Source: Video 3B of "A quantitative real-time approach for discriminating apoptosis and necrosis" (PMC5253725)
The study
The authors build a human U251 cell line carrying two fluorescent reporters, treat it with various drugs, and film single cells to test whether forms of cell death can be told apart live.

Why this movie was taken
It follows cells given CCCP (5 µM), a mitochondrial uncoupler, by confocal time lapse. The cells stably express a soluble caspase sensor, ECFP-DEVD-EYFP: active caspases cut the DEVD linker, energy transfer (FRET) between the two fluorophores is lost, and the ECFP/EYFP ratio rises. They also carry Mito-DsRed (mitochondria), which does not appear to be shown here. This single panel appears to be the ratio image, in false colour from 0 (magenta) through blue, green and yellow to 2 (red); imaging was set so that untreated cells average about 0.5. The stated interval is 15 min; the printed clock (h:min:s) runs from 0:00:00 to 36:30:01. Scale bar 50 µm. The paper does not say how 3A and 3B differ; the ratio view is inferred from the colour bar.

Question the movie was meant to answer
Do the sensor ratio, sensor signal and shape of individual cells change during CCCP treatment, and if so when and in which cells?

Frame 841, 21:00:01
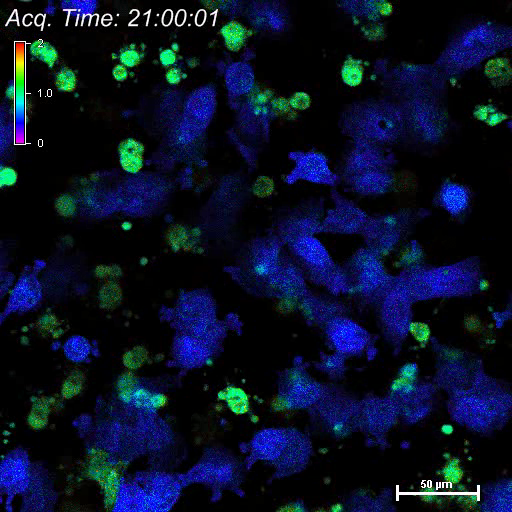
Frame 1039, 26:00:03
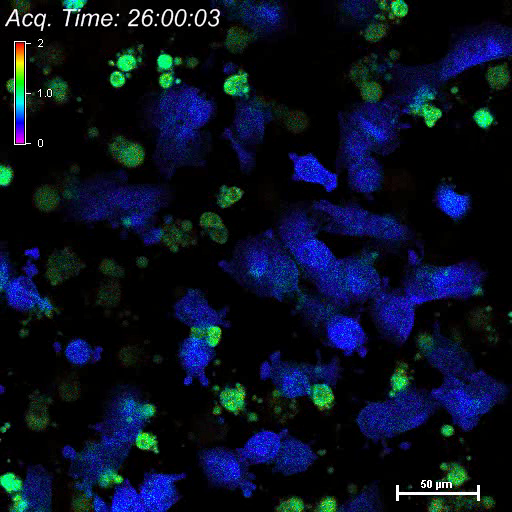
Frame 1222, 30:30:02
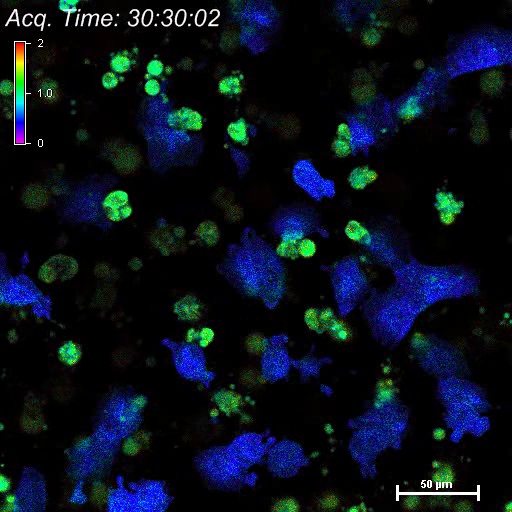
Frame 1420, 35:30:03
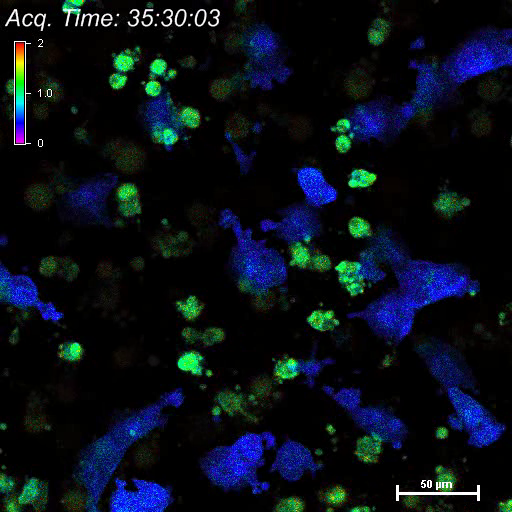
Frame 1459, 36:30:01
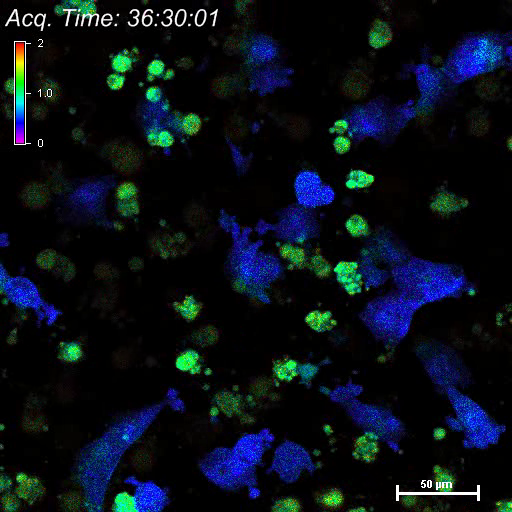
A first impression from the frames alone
Star-shaped piece stays uncleaved beside its dying partner, then cleaves its sensor about three hours later. At 30.5-32 h the piece and the compact cell are both low-ratio and seem joined by a thin bridge. By 33 h the cell body is high-ratio and blebbed, but the star stays near living-cell values until 35.5 h, rises by 36.5 h and loses its points. A soluble enzyme and sensor in shared cytoplasm should equilibrate within minutes, so the bridge was probably closed. Inference: if this is an anucleate cytoplast, it holds its own mitochondria and procaspases and runs its own delayed apoptotic clock, which would separate caspase timing from the nucleus. Slow transfer from the corpse would be an alternative.

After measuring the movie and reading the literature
Cut-off cell piece dies hours after its neighbours
In one event, a small and apparently nucleus-free piece in a CCCP-treated culture stayed uncleaved when the cell it may have come from died and when the cell it was touching died, and only about 7 h and 3.5 h later did its own death sensor change.

What cannot be tested comes first: there is no DNA dye, z-stack, photobleaching, caspase inhibitor or second example. So absence of a nucleus, closure of contacts and the cause of the sensor change are inferred.

The observation itself holds, in one event. A star-shaped piece about 12 µm across kept a living-cell ratio of 0.44-0.47 for 13 steps until 35:30, then rose to 0.61 and 0.79. The compact cell touching it had switched at 32:30, so the lag is about 3.5 h. In the merged movie of the same field, donor rises, acceptor falls and the piece shrinks. Living pixels elsewhere changed by 0.003 or less, so this is not drift. Glow from the corpse is unlikely, as the star sat unchanged beside it for three hours.

Tracing back changes the history. The star was not half of the compact cell. From 8 to 21 h it was a flat skirt beside or beneath a bright, rounding cell above. That broad link faded between 22 and 24 h, when the star met the compact cell. The cell above switched at 29:00 with the star still at 0.45. The simple reading is that the star was already closed off, so no special barrier is needed. Two measurements weaken this: a faint link to the cell above returned at 27:30-28:30, and contact with the compact cell stayed strong in projection. A small flat nucleated cell also remains possible. Visible Mito-DsRed points suggest some mitochondria, but far fewer than in a living cell.

An oval fragment, separate from the star since 31:00, rose from 0.40 to 0.55 in the same step. That argues mildly against leakage from the corpse and hints at shared inherited timing. However, it reached only 0.59, the merged movie does not clearly confirm it, and other objects changed in that step, so chance is of order 10%.

Of two pieces followed, both stayed uncleaved when the adjoining cell switched, but only the star changed later; the other was unchanged for ten hours. None of three independent movies, seen as stills, showed the event.

The searched text and Figure 3 do not report it; Supplementary Figures S1 and S2 were not opened. The nearest paper opened describes footprints formed during apoptosis by caspase-driven contraction. What is left as new is one remnant that changes its sensor hours later. Apoptosis without a nucleus is, from memory, already known. I judge this a new case of a known kind.

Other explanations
1. Small or flat nucleated cell cut by one optical plane (about 25%). For: no DNA dye; star began overlapping a flat area. Against: no nuclear disc or mitochondrial ring by eye over many hours; small body.
2. Slow or late transfer from the compact corpse (about 12%). For: contact signal persists and reads 106 at 36:00. Against: no gradual rise over 3.5 h; the detached oval also rises in 3B.
3. Acidification or acceptor quenching, or general collapse, rather than cleavage (about 10%). For: CCCP collapses proton gradients and EYFP is pH-sensitive (established knowledge); quenching can also unmask the donor. Against: looks like the other dying cells; living neighbours unchanged.
4. Overlap or light spill from the corpse (under 3%). Against: corpse bright from 32:30 with the star unchanged; the change spans the star body.
5. Drift, focus or display change (under 2%). Against: living pixels change by 0.003 or less.
6. Star and compact cell as halves of one cell, the first reader's picture (under 5%). Against: traced as separate objects that met at about 23-24 h.
For the star-oval synchrony only: coincidence. Two other objects rise in the same step among roughly 18 living objects counted by eye on the a check map, so a chance match is of order 10%.

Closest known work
- PMC12528690 (opened in passages), 'footprint of death', is the nearest paper opened. Same: nucleus-free material left on the substrate by dying cells. Differs: it forms during apoptosis, needs caspase-cleaved ROCK1 and holds few organelles. The star lost its broad link about 5 h before its presumed parent switched. Left as new: one remnant that stays uncleaved for hours and then changes its sensor.
- Apoptosis without a nucleus (Jacobson, EMBO J 1994): memory only; PMC395043 was tried and is not in the collection. A lead, not a test.
- Sister cells dying together (Spencer 2009): memory only. Search gave PMC4461398 and PMC5785974 (abstracts only), on variability between whole cells.
- PMC11237086 (abstract only): apoptotic trigger waves in Xenopus extract, a continuous cytoplasm.
- PMC3121597 (abstract only): local caspase activation in neurites, with anchored sensors.

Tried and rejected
- Drift or display change: rejected. Corpse spill: rejected.
- Star as half of the compact cell: rejected by tracing. One bridge value (118 at 24:00) is invalid because the seed fell on the compact cell.
- Second piece, a triangular tail at (240,155): stayed 0.38-0.42 from 26:30 to 36:30 although the cell above went 0.43 to 1.06 at 26:30. It never switched, which counts against late switching as a general fate. Its continuity with that cell is uncertain, as it was greener.
- A dot beside that corpse gave contaminated ratios (0.42-0.85) and is not used.
- Oval: not confirmed in 3A and no clear mitochondria (95th percentile R/G 0.64-0.80), so synchrony is downgraded.
- Automatic scan for isolated pieces found few trackable objects, so no rate.

